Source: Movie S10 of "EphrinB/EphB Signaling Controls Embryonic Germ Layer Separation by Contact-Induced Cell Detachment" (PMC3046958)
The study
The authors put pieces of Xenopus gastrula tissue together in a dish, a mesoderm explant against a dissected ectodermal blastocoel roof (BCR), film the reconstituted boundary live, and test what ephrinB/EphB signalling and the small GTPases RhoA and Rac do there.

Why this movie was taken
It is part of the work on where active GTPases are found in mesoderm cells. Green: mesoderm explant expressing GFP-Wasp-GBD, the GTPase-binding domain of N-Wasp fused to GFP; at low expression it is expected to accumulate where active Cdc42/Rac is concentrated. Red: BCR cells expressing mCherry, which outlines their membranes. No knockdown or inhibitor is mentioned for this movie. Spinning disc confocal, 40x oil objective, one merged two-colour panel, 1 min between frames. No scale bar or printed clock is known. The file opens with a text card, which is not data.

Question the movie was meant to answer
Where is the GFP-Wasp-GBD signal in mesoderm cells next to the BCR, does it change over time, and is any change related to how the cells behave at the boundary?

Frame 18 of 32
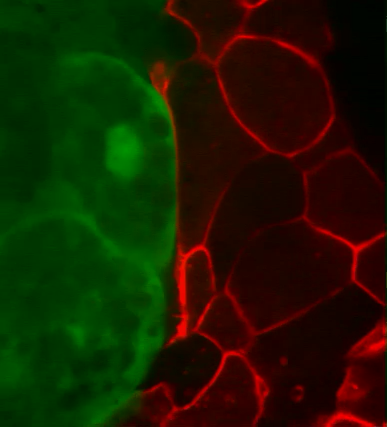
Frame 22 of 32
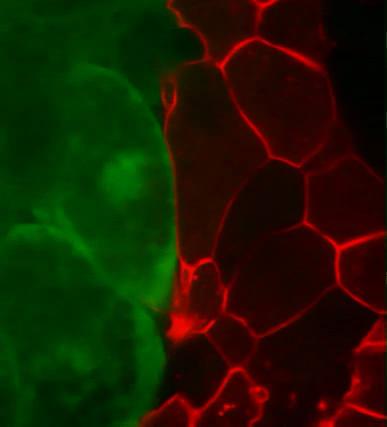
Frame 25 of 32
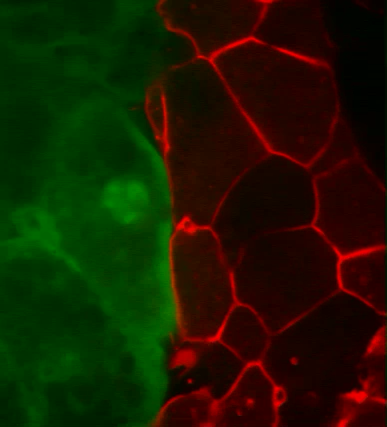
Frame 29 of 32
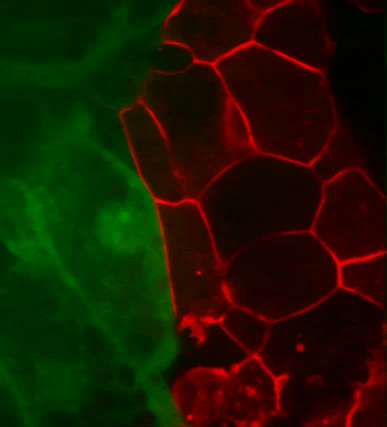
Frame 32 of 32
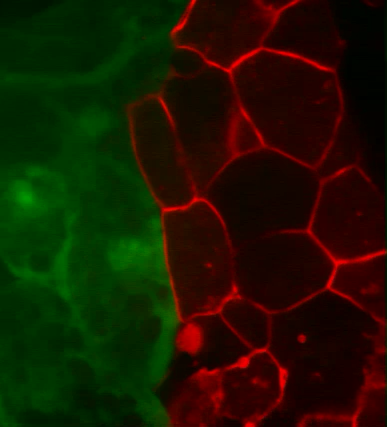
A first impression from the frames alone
The upper mesoderm cell moves along the ectoderm and takes over the BCR cell its neighbour left. Seen: the BCR profile that covered the lower cell (9-15) and parted from it (16-18) is contacted by the upper cell's corner from 22-23, with a long smooth contact by 25. Nucleus-like signal, corner and border shift the same way while deeper BCR cells move little; the opposite shoulder peels. Inference: a cell can count as 'remaining attached' while changing partners, with release at the rear and attachment at the front. That is migration-like use of detachment and would make 'attached' and 'detached' poor fixed cell fates.

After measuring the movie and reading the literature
Mesoderm cell slides onto neighbour's vacated ectoderm contact
In one filmed case, a frog mesoderm cell that stays attached to the ectoderm shifts along it, letting go at one end and touching the ectoderm cell its neighbour had left, a behaviour the authors already describe from another of their movies.

First, what could not be tested: there is no z-stack, one cell and no perturbation of the movement, so active migration, front-rear coupling and any trigger remain inference.

In Movie S10 two mesoderm cells lie against the ectodermal roof; the caption says the upper one 'remains in contact' while the lower detaches. The first reader saw that the upper cell does not simply stay but ends on the ectodermal cell its neighbour had touched. For that one cell, this is in the pixels. Between frames 18 and 32 its nucleus-like spot moves 98 px along the boundary while four of four tracked junctions deeper in the ectoderm move 9-12 px. The corner it shares with the lower cell descends from about 272 to 335 px. Close apposition ends at 260 px in frame 22 and 324 px in frame 23, so the new contact closes within about a minute; the upper limit of contact recedes from 84 to about 157 px by frame 24.

Several measurements cut against the simple reading. The corner was moving from frame 9, before the neighbour was clearly off, so vacancy is not shown to be the trigger. The ectodermal sliver's upper edge moves 41 px towards the cell, about 40% of the gained overlap. The rear gap is later partly filled by another ectodermal profile. The one deep ectodermal cell that could be segmented grew 57% and deep edges sharpened, so the plane or tissue shape changed; drift in focus is a real contributor and I lowered my confidence. A GTPase-sensor pulse at the advancing corner was not found above general cortical levels.

Movie S3, control mesoderm, shows one cell whose tip slides about 210 px with its rear following. Sampled frames of S1 and S9 show no clear example. Ephrin-depleted mesoderm (S4) and ectoderm on ectoderm (S6) show none. One of five movies is illustration, not statistics.

The source paper already states the behaviour: mesoderm cells 'can move along the BCR into gaps produced by other retracting mesoderm cells (Movie S3)', as a mechanism for collective migration, and its model figure draws the cycle on an ectodermal substrate. Events are counted per hour, so attached and detached were never fixed fates. Figure 8B appears to stop before the takeover. What is left as new is one unreported instance, plus a low-probability question of whether the ectodermal cell takes part.

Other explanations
(1) Focal drift or tissue tilt exposing other parts of cells that stay put: about 20-25% as the main cause, and probably a contributor. FOR: BCR slivers widen into full profiles; face-on red membrane at f19-22 becomes a sharp line at f23-24; one deep BCR cell grows 57% and deep edges sharpen. AGAINST: four deep junctions keep position (9-12 px in y) and track at NCC >=0.85, while nucleus and corner shift many times further over many minutes. Not excluded without z.
(2) BCR surface cell spreading under a mesoderm cell that stays put: partly true (sliver top -41 px, f18-28), but does not explain the net +88 px of the nucleus.
(3) Whole-field drift: rejected for f18-32.
(4) Passive displacement by rearrangement of the explant, not active migration: compatible with the main reading's geometry; about 30% if the movement is real. Not distinguishable here; early co-movement of the corner and sliver top (f9-15) fits pulling through intact contacts.

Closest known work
PMC3046958 (source, opened) is the nearest: same behaviour and same migration reading, stated for Movie S3. Left as new: only that Movie S10's 'attached' cell is a further example, with numbers. PMC4172438 (opened, passages): attachment/detachment cycles between dissociated ectoderm and mesoderm cells, cadherin-Eph balance; no partner exchange along the boundary in passages read. PMC5537356 (opened, passages): detachment rates at heterotypic contacts; no sliding or takeover in passages read. Abstract only, not opened: PMC7815211 (Rock-dependent mesoderm motility), PMC8553573 (head mesoderm on blastocoel roof), PMC11360141 (leader and follower mesendoderm rows).

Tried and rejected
Blob tracking of the nucleus failed from f24, replaced by template tracking. Phase correlation of deep BCR was noisy, replaced by junction tracking. Watershed areas of BCR cells failed for 3 of 4 cells; the one usable cell speaks for a plane or shape change. GBD pulse at the attaching corner: corner/cytoplasm 1.63 (f18), 1.79 (f22), 1.88 (f23), 1.80 (f24), 1.69 (f26), 1.96 (f27), 1.37-1.53 (f28-32); upper cortex 1.69-2.08 over f18-27. No distinct pulse, so no GTPase claim. Gap-map rows above about y=150 after f25 are unreliable because a new BCR profile enters. A closer look at S1 found no clear second wild-type example.

